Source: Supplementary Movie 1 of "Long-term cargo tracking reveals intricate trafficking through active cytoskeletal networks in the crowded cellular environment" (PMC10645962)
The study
The authors use label-free interferometric scattering (iSCAT) microscopy, combined with fluorescence, to follow cargo transport in living COS-7 cells (monkey kidney fibroblast line).

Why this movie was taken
It belongs to the first experiment, which compares the two imaging methods. Cells were incubated for 6 h with 20-nm fluorescent polystyrene beads, which they take up into vesicles. The single grey panel appears to be the fluorescence channel, so bright spots are beads and unlabelled cell structures are not seen. Small squares and coloured lines appear to be tracking marks and paths; the colours seem only to tell tracks apart, but this is not stated. The paper says beads were tracked at 10 Hz; the printed clock runs from 0.0 to 299.4 s. The scale bar length is not given. The cell edge is not drawn, and in the related figure some spots lie outside the cell. The file caption gives no description, so which part of the figure this movie matches is partly inferred.

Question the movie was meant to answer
How do individual beads move over about 5 min, and do they all move in the same way?

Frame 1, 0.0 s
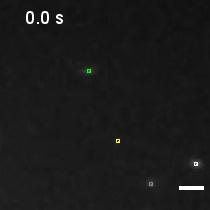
COS-7 cells take up 20-nm polystyrene beads from the medium by endocytosis, so after 6 h most internalised beads probably sit inside endosomes or lysosomes, and a fluorescent spot reports the vesicle carrying them. In mammalian cells generally, such vesicles switch between states. Kinesins and dynein haul them along microtubules, typically at around a micrometre per second, while between runs they jiggle in the crowded cytoplasm, held by actin, organelles or tethers. The movie asks how often each bead does which over five minutes, and whether all behave alike.

At time zero the population is sparse: four well-separated spots carry tracking marks, with no paths yet, so nothing can be said about motion. They differ in brightness. One gives a strong halo and another barely rises above background, which could mean different numbers of beads per vesicle or different heights relative to focus. The large region between and beside them, including the enlarged area, shows no clear bead, but it need not be empty: unlabelled organelles and filaments are invisible here. With no cell edge drawn, any of the four could also be stuck to the glass outside the cell. Such a bead should stay fixed, whereas vesicle-borne cargo should wander or run.

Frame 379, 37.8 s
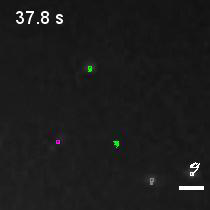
Motor-driven runs now separate one cargo from the rest. A vesicle carrying beads appears at the field edge at 9.6 s, waits close to it until about 16 s, then crosses the seemingly empty region almost straight, covering about four scale-bar lengths by 25 s. Such sustained, directed travel fits hauling along microtubules and is hard to explain by diffusion. Without the nucleus or cell edge, we cannot tell dynein-driven inward from kinesin-driven outward transport. The path restarts at 26.4 s, about 1.3 bars farther along the route, with a faint smear of bead signal between the two marks, so one cargo probably outran its tracking in a burst.

The vesicle is then held from about 27 to 31 s, creeps on, and between 32 and 36 s backs up by about 0.4 bar before setting off again; its track restarts once more at 37.8 s. Opposing motors or recoil from a tether could cause the back-step.

The original four stay local. Two barely shift, suggesting tethering or beads stuck to glass. The dim central one jitters within a small patch, partly perhaps from localisation error. The rightmost shuttles, then makes a short excursion by 37.8 s, so it is not simply glued down.

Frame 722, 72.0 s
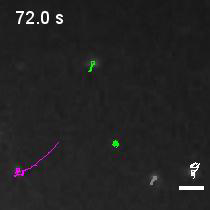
The travelling vesicle goes from hauling to confinement. It first covers about 1.8 scale-bar lengths in 4.2 s along a smooth curve, probably following a bent microtubule, so the stop and back-step before it were temporary. A small spur partway suggests a brief hitch or reversal. The run ends at about 42 s, and for the next 30 s the cargo wanders within less than half a bar length. Probably its motors detached, opposing motors stalled it, or a filament crossing or organelle blocked it; the bead signal cannot tell which.

The two beads I called nearly still, the uppermost and the lower one, now creep the same way by 0.15–0.2 bar. That weakens my suggestion that they were stuck to glass. The dim central bead keeps its place, arguing against whole-field drift. Their creep is tens of times slower than the run, perhaps because cytoplasm or the filaments holding them are moving. The rightmost bead still shuttles over a short stretch.

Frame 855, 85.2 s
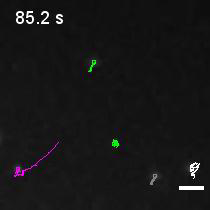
No cargo starts a new run in these 13 s, and the main result is how long the traveller's pause lasts. The vesicle that was hauled across the field has now stayed in the same small patch for just over 40 s, longer than its visible crossing, and its recent steps fall almost entirely on ground it had already covered. That favours a real holding state over a brief motor slip, perhaps a tether, a cage of actin and organelles, or balanced opposing motors. Motion alone cannot separate these.

The rightmost bead also returns over its own path, moving about 0.15 of a bar away from the lower end of its range, as expected for cargo confined to a short corridor or loosely tethered. The dim central bead still jitters in place. The two creeping beads each add less than a tenth of a bar, which is what their average pace so far predicts for 13 s, so their shift may well be steady, though this interval is too short to prove it.

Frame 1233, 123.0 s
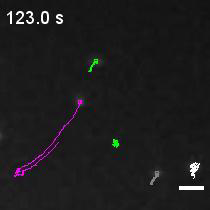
The held vesicle breaks free and is hauled back the way it came, so its pause of just over a minute was reversible. It stays in its patch through 108 s, steps out by 110.4 s, then covers about two scale-bar lengths by 117.0 s and nearly one and a half more by 121.2 s, where it stops again. Its return follows the same bend as the inbound path, displaced sideways by roughly a fifth of a bar. This suggests a neighbouring microtubule in a bundle, or the same one shifted during the pause. If polarity is shared, the opposite motor class has taken over, kinesin for dynein or vice versa; on an antiparallel neighbour, one class could do both.

The uppermost and lower beads creep roughly another tenth of a bar in their earlier shared direction. That persistence makes slow movement of their surroundings plausible. The dim central bead still jitters in place, and the rightmost mostly fills in its old range.

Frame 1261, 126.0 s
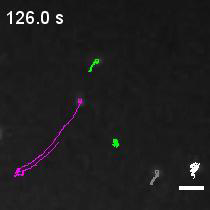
The returning vesicle is still held where it stopped, so its trip back is broken by a second hold. At its earlier running pace it would have covered about a scale-bar length in these 3 s, but it shifts by less than a tenth of a bar around one point. The halt began at about 121.2 s and has now lasted nearly 5 s.

This hold lies nearly four bar lengths from the first, so the vesicle is not tied to one special site. Filament crossings, organelles or opposing motors could each stop cargo at several places along its route. Five seconds cannot show whether this is a brief hitch or another minute-long capture.

The other four beads show no clear change. A further bead glows at the left margin, too cut off by the field edge to interpret.

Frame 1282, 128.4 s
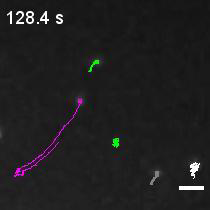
The returning vesicle remains held, and no cargo starts a run. At its earlier pace of about 0.3 scale-bar lengths per second it would have covered more than two bars since it stopped at about 121 s, yet it stays within roughly a tenth of a bar of the same point. The stop has now lasted about 7 s, longer than a momentary motor misstep but far short of the earlier minute-long hold.

The vesicle sits tightly at the end of its path instead of spreading into a patch as it did during the first hold. That would fit cargo still attached to its microtubule, with motors stalled or pulling against each other, or a short tether. The evidence is weak, because a loosely caged vesicle may simply need longer to explore its cage.

The other four tracked beads change no more than their frame-to-frame jitter, so this interval cannot test the slow shared creep.

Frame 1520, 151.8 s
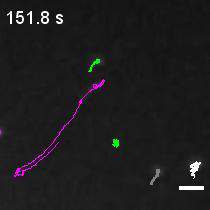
The vesicle switches repeatedly between hauling and holding, and finally reverses. It leaves its stop soon after 128.4 s, covering about 0.8 of a scale-bar length by 132.0 s, so that halt was a hitch of several seconds, not another minute-long capture. It resumes along the same curving course, supporting my guess that it had stayed close to its track. It then holds for roughly 12 s, advances about a third of a bar by 147.6 s, and by 151.8 s has backed up nearly half a bar, slightly past that hold.

Such a quick reversal over nearly the same ground would fit kinesin and dynein on one vesicle, with control passing between them. Hopping to a nearby antiparallel microtubule, or recoil from a tether, remains possible.

The uppermost and lower beads creep another tenth of a bar or less in their shared direction, while the central one jitters in place, so any slow movement of their surroundings is probably local.

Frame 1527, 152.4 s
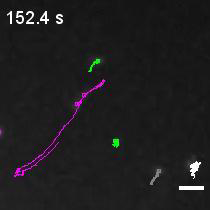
The vesicle's reversal is no slip but a fast retreat along its own route. In 0.6 s it goes back over much of the bent path it had just climbed, ending beside the site of its stop of several seconds around 126 s. If the farther of two tracking squares is current, as the faint glow there suggests, it covered about one scale-bar length; the nearer square would make it about half, and may be a leftover mark. Either distance gives a pace well above that of its ordinary runs, matched only by the burst near 26 s.

Keeping to the same curve favours the vesicle remaining on its microtubule or a close neighbour, with the opposing motor class pulling. The burst could mean that motors which had been resisting let go, removing drag. Elastic recoil of a stretched tether or bent filament could also be this quick, but would have to act along the curve. Whether the vesicle has been caught again at its old stop cannot be judged yet.

The other tracked beads show no clear change.

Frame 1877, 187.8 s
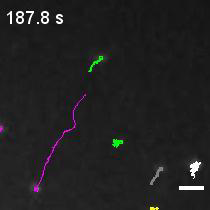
The vesicle is not recaptured at its old stop. It keeps running back, but this time it changes route and then proceeds in jerks. By 158.4 s it has gone about two scale-bar lengths, with a sharp kink where it sidesteps and then swings back toward its earlier path. It next slows to roughly a third of a bar over 12 s, jumps about 0.4 bar by 172.2 s, nearly stands still for some 6 s, and runs about 1.2 bars to 183.6 s, curving away from the site of its first long hold. From then to 187.8 s it does not advance.

Kinks and branching suggest it switched microtubules at crossings, with the slow spells perhaps a tug-of-war or obstruction; a bending filament could also reshape the path. This weakens my inference that the retreat kept to one track. The nearer square was probably a track restart, not a leftover, since the new path begins there.

The uppermost and lower beads creep another 0.1–0.2 bar. The central bead steps just outside its patch by 187.8 s, too recently to call release.

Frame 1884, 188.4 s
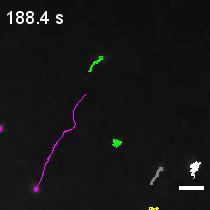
The cargo population is essentially unchanged over these 0.6 s. The central bead is back within its usual patch, so the sidestep at 187.8 s was a brief excursion or a localisation error for a dim spot, not the start of a release. A loosely tethered or caged vesicle would behave this way, with the restraint still holding, though the return alone cannot identify what holds it.

The travelling vesicle remains held where its last run ended at about 183.6 s. It shifts by less than 0.05 of a bar, which is within tracking error, so the stop has now lasted nearly 5 s with no sign of renewed hauling or reversal. The uppermost, lower and rightmost beads show no clear movement, as expected at such slow or confined rates. The background dims across the whole field, so this is probably a change in display or illumination and says nothing about bead load.

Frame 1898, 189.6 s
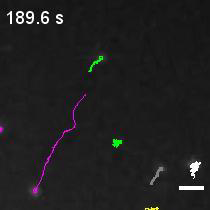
The travelling vesicle ends a stop of about 5 s with a small step in the direction it was already going. It shows no detectable movement through 189.0 s, then shifts about 0.1 of a scale-bar length by 189.6 s. A brief pull by its motors, a yielding obstacle, or jostling within a confining space could each produce so short a step, and it is close to tracking error. The unchanged heading gives no sign of another reversal or microtubule switch, but one step does not show that hauling has resumed.

The uppermost, lower, central and rightmost beads show no clear movement. A further bead at the lower margin adds about 0.1–0.2 of a bar sideways to its path, but the field edge cuts it off, so a run cannot be told from local wandering or poor localisation. The whole field brightens again, so the rise in bead halos does not indicate greater bead load.

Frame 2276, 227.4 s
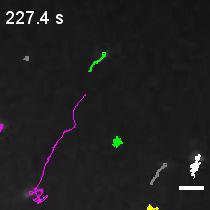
The travelling vesicle settles into a local search, its second long confinement, which in effect began when its run ended at about 184 s. It bends off its heading by about 193 s and is only about half a bar farther on at 202.2 s. It then makes two quick strokes of about half a bar each between 204 and 207 s, loops back, and from about 212 to 226 s stays within roughly 0.2 bar near where it first arrived. The strokes spread wider than in the first hold, suggesting a loose cage or brief pulls along crossing microtubules rather than a short tether. At 227.4 s it lies at the patch's edge, too recently to call escape.

The rightmost bead extends its corridor by roughly 0.3 bar by 202.2 s and stays near the new end, so its confinement can shift. The uppermost and lower beads creep another 0.2 bar together while the central one stays put, again favouring local movement of their surroundings. Short tracks appear near the upper left, perhaps one dim cargo coming and going from focus, but their link is uncertain.

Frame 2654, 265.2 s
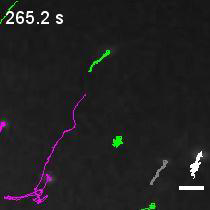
The travelling vesicle was escaping at 227.4 s, but it soon reverses. It runs out along a side branch, about 0.4 of a scale-bar length by 229.8 s, stands for some 4 s, and adds about 0.65 by 240.0 s. It then retraces nearly the same line, crosses its old search patch and climbs a new branch, covering about 1.8 bars between 244 and 249.6 s. Since then it has stayed within about 0.2 bar. Several routes meeting at the patch favour a microtubule crossing over a simple cage: in monkey kidney BS-C-1 cells, endolysosomes pass, pause, switch or reverse at such crossings (PMC5482975).

A track across the upper-left corner advances step by step for about 2.4 s at 243.6–246.0 s, at a running pace, and is probably other hauled cargo. A bar-long straight stroke below it appears in a single jump and is more likely a linking error.

The uppermost, lower, rightmost and left-margin beads all shift the same way, by up to 0.2 bar, so the creep is broader than the local movement I proposed. Cytoplasmic or cell movement could carry them; the nearly fixed central bead argues against stage drift and may be anchored to the glass.

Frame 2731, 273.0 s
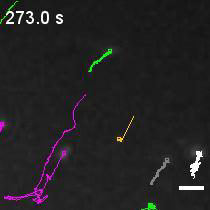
The travelling vesicle is released from a hold of roughly 21 s and returns to hauling. It stays at the end of its side branch through 270.6 s, then covers about half a scale-bar length by 271.8 s and another 0.5–0.6 by 273.0 s. This pace is close to that of its first crossing. The new path is nearly straight and roughly parallel to its older route, about 0.4 bar away, so the vesicle probably follows a separate, similarly aligned microtubule rather than retracing the old one. Continuing outward along the branch suggests renewed motor engagement or a cleared obstacle, with no need for a change of motor class.

The central bead's track is replaced by one with a bar-long straight stroke ending in the same patch. With no gradual approach visible, this is probably a linking error, not a run.

The uppermost and lower beads advance less than 0.1 bar, in line with their average pace. The left-margin bead does not visibly follow, but over 8 s such a shift would be too small to detect, so this does not test how widely the creep is shared.

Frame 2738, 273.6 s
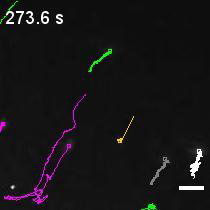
The vesicle keeps hauling without a pause, so its release was a genuine return to processive transport. It gains about 0.3 of a scale-bar length in 0.6 s, matching or slightly exceeding its pace over the previous 2.4 s. The bead glow moves with the mark, making a linking error unlikely. Its course bends gently away from the older route, widening the gap to about half a bar. That supports a separate microtubule that is not strictly parallel.

A compact, untracked spot appears suddenly beside the old search patch. It is tighter than the tracked bead halos and shows no approach, so it could be a detector event or a bead briefly entering focus; one frame cannot establish new cargo. The simultaneous background dimming is probably display rescaling.

The left-margin, lower and rightmost beads each step about 0.1 bar, but the lower one moves in a different direction from the others. Local jitter or tracking error therefore explains these steps better than a shared flow, and the uppermost bead stays put.

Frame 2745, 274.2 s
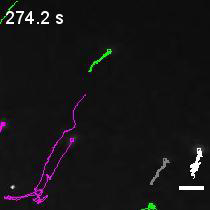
The vesicle stays in processive transport, advancing about 0.27 of a scale-bar length in 0.6 s, essentially its previous pace, with no sign of a hitch or reversal. Its heading has also stopped veering from the older route. The path ahead now points toward the outer corner of the kink where this vesicle sidestepped during its earlier retreat, about half a bar away. That sidestep may therefore have been a switch between two microtubules, with the vesicle now travelling up the one it left or bypassed. Rejoining the old route there would support this; passing it by would argue for a third filament.

The compact spot beside the old search patch is unchanged in place and shape. It is only about half as wide as the image of a tracked bead, so a detector event still seems likelier than cargo, even though it lasts into a second frame. The dim central bead's mark and path vanish together, probably because the tracker lost it; nothing shows release or a run. The remaining beads hardly move.

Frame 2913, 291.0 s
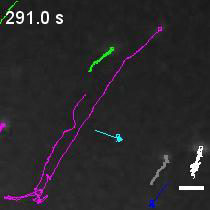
The vesicle completes its longest sustained haul in one direction, about 5.7 scale-bar lengths in 16.8 s with no visible reversal and only hitches of about a second, heading back toward the side from which it first entered. Its pace is not constant: about 0.4 bar per second at first, falling to roughly 0.25 between 282.6 and 288.6 s, then recovering to about 0.4. The slow phase includes two near-stops, at about 282.6–283.8 s and 285.0–286.2 s, the second at a bend in the path. That would fit a microtubule crossing or an obstacle, though fewer engaged motors or extra drag could also slow it.

The vesicle passes about 0.25 bar outside the old kink and diverges instead of rejoining the route, so my two-microtubule explanation now looks less likely than a third filament, unless the filaments have moved.

The central bead is tracked again in its usual patch and later gains another straight stroke without an approach, supporting a linking error. The compact spot disappears without moving. The uppermost, lower and rightmost beads shift by up to 0.15 bar in similar directions; any movement of the left-margin bead is too small to judge.

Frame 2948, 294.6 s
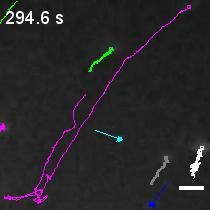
The vesicle hauls on toward the edge where it first entered, but its motion is again broken into a fast phase, a hitch and a restart. It covers about one scale-bar length by 292.8 s, somewhat faster than its recent pace. It then advances only about 0.2 bar in the next 1.2 s before regaining roughly 0.25 bar in the last 0.6 s.

The slowdown begins at a bend, and the vesicle leaves on a shallower heading without backing up. That is the second slow phase at a bend in this run, which strengthens the case for microtubule crossings or obstacles over a random drop in engaged motors, though two cases are few. The same direction of travel afterwards suggests one motor class stayed dominant, perhaps after stepping onto a crossing filament or being steered round an organelle.

The other tracked beads show only jitter, too little to test the slow creep over 3.6 s.

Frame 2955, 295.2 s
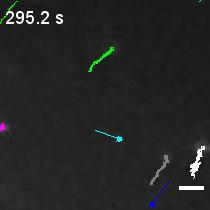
The travelling vesicle probably keeps hauling outward along its route and is now leaving the field. Its mark and whole path vanish together, while a short new track appears at the upper edge, about half a scale-bar length ahead and on nearly the same heading. The loss of the old path therefore probably means the tracker lost its link; it is not evidence that the vesicle released its beads or broke down.

If the new track is the same cargo, it covered about 0.5 bar in 0.6 s, roughly twice its pace just before. Such a burst could follow release from the drag or obstacle at the last bend, and a long step might itself have broken the link. A different vesicle entering at the edge remains possible, since the field boundary cuts off the new track.

The other tracked beads show only jitter.

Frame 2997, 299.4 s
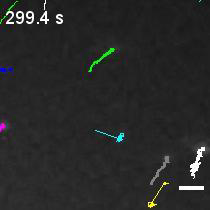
The travelling vesicle does not reappear, so it has probably been hauled out of the field. The short path at the upper edge stays unchanged for 4.2 s, as expected if its cargo is already outside, so the suggested final burst cannot be tested.

A new track appears just inside the left margin at 297.0 s and reaches the edge by 298.2 s, about 0.4 of a scale-bar length. That pace would suit motor-driven transport, but no distinct bead glow accompanies it, so dim cargo and false detection both remain possible. A brief track at the upper edge is equally uncertain. The lower-margin bead's new track leaps nearly a bar in 0.6 s, almost repeating its lost predecessor's stroke, so alternating detections are likelier than a run.

The central bead jitters and the others barely move. Across five minutes, then, beads clearly do not behave alike: one cargo alternated long hauls, holds and reversals, while most stayed confined or crept.

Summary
COS-7 cells take up beads by endocytosis, so each spot probably marks an endosome or lysosome. In mammalian cells, kinesins and dynein haul these along microtubules, while crowding and tethers hold them between runs. One cargo, probably the same vesicle despite broken tracks, alternated between these states. It entered at 9.6 s, crossed the field between about 16 and 42 s with a stop and a short back-step at 27–36 s, then stayed in a small patch for just over a minute. It ran back from about 110 s, was held for 7 s from 121 s, and reversed by 151.8 s. After a kinked, jerky retreat it stopped at about 184 s and searched locally, made a side trip and return between 227 and 249 s, and was held again until about 270 s. A last long haul, with brief hitches, took it toward the side it had entered, and its track was lost by 295.2 s. The uppermost and lower beads crept about 1.2 scale-bar lengths overall at a fairly steady pace. The rightmost shuttled and shifted; the central one jittered in place.

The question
Beads did not all move in the same way. One cargo switched between directed runs (about 0.25–0.5 bar per second, with short bursts above 1), holds and reversals, as the paths at 126.0, 188.4 and 273.6 s show. Two beads crept slowly, roughly a hundred times slower than the runs. The rightmost kept to a shifting corridor, and the central one stayed in its patch; comparing 0.0 with 299.4 s shows this. The movie answers clearly that motion differs, but only partly how common each mode is: few beads were followed, one did nearly all the running, and some tracks are unreliable. It does not identify motors, filaments or whether every bead was inside the cell.

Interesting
First, the vesicle hitched at two bends in its last run, and several routes met at its search patch near 184–250 s. This suggests microtubule crossings stall or redirect cargo, as reported for endolysosomes in monkey kidney BS-C-1 cells (PMC5482975). Confidence is moderate; imaging labelled microtubules alongside cargo would show whether pauses fall at crossings.

Second, the uppermost and lower beads crept in a similar direction throughout, and the rightmost and left-margin beads shifted roughly the same way by a smaller amount, while the dim central bead ended only about 0.2 bar from its start. Cytoplasm or filaments may be carrying them, or the cell may be moving. Confidence is fairly high for the creep, low for its cause. Fixed fiducials, a cell-edge image and actomyosin or microtubule inhibitors would separate drift, cell movement and active flow.

Third, the vesicle's return by 121 s ran about 0.2 bar beside its inbound path. It may have used a neighbouring microtubule, or one that moved. Confidence is low to moderate. Labelled microtubules would distinguish these, and acute kinesin or dynein inhibition would test which motor drives each direction.

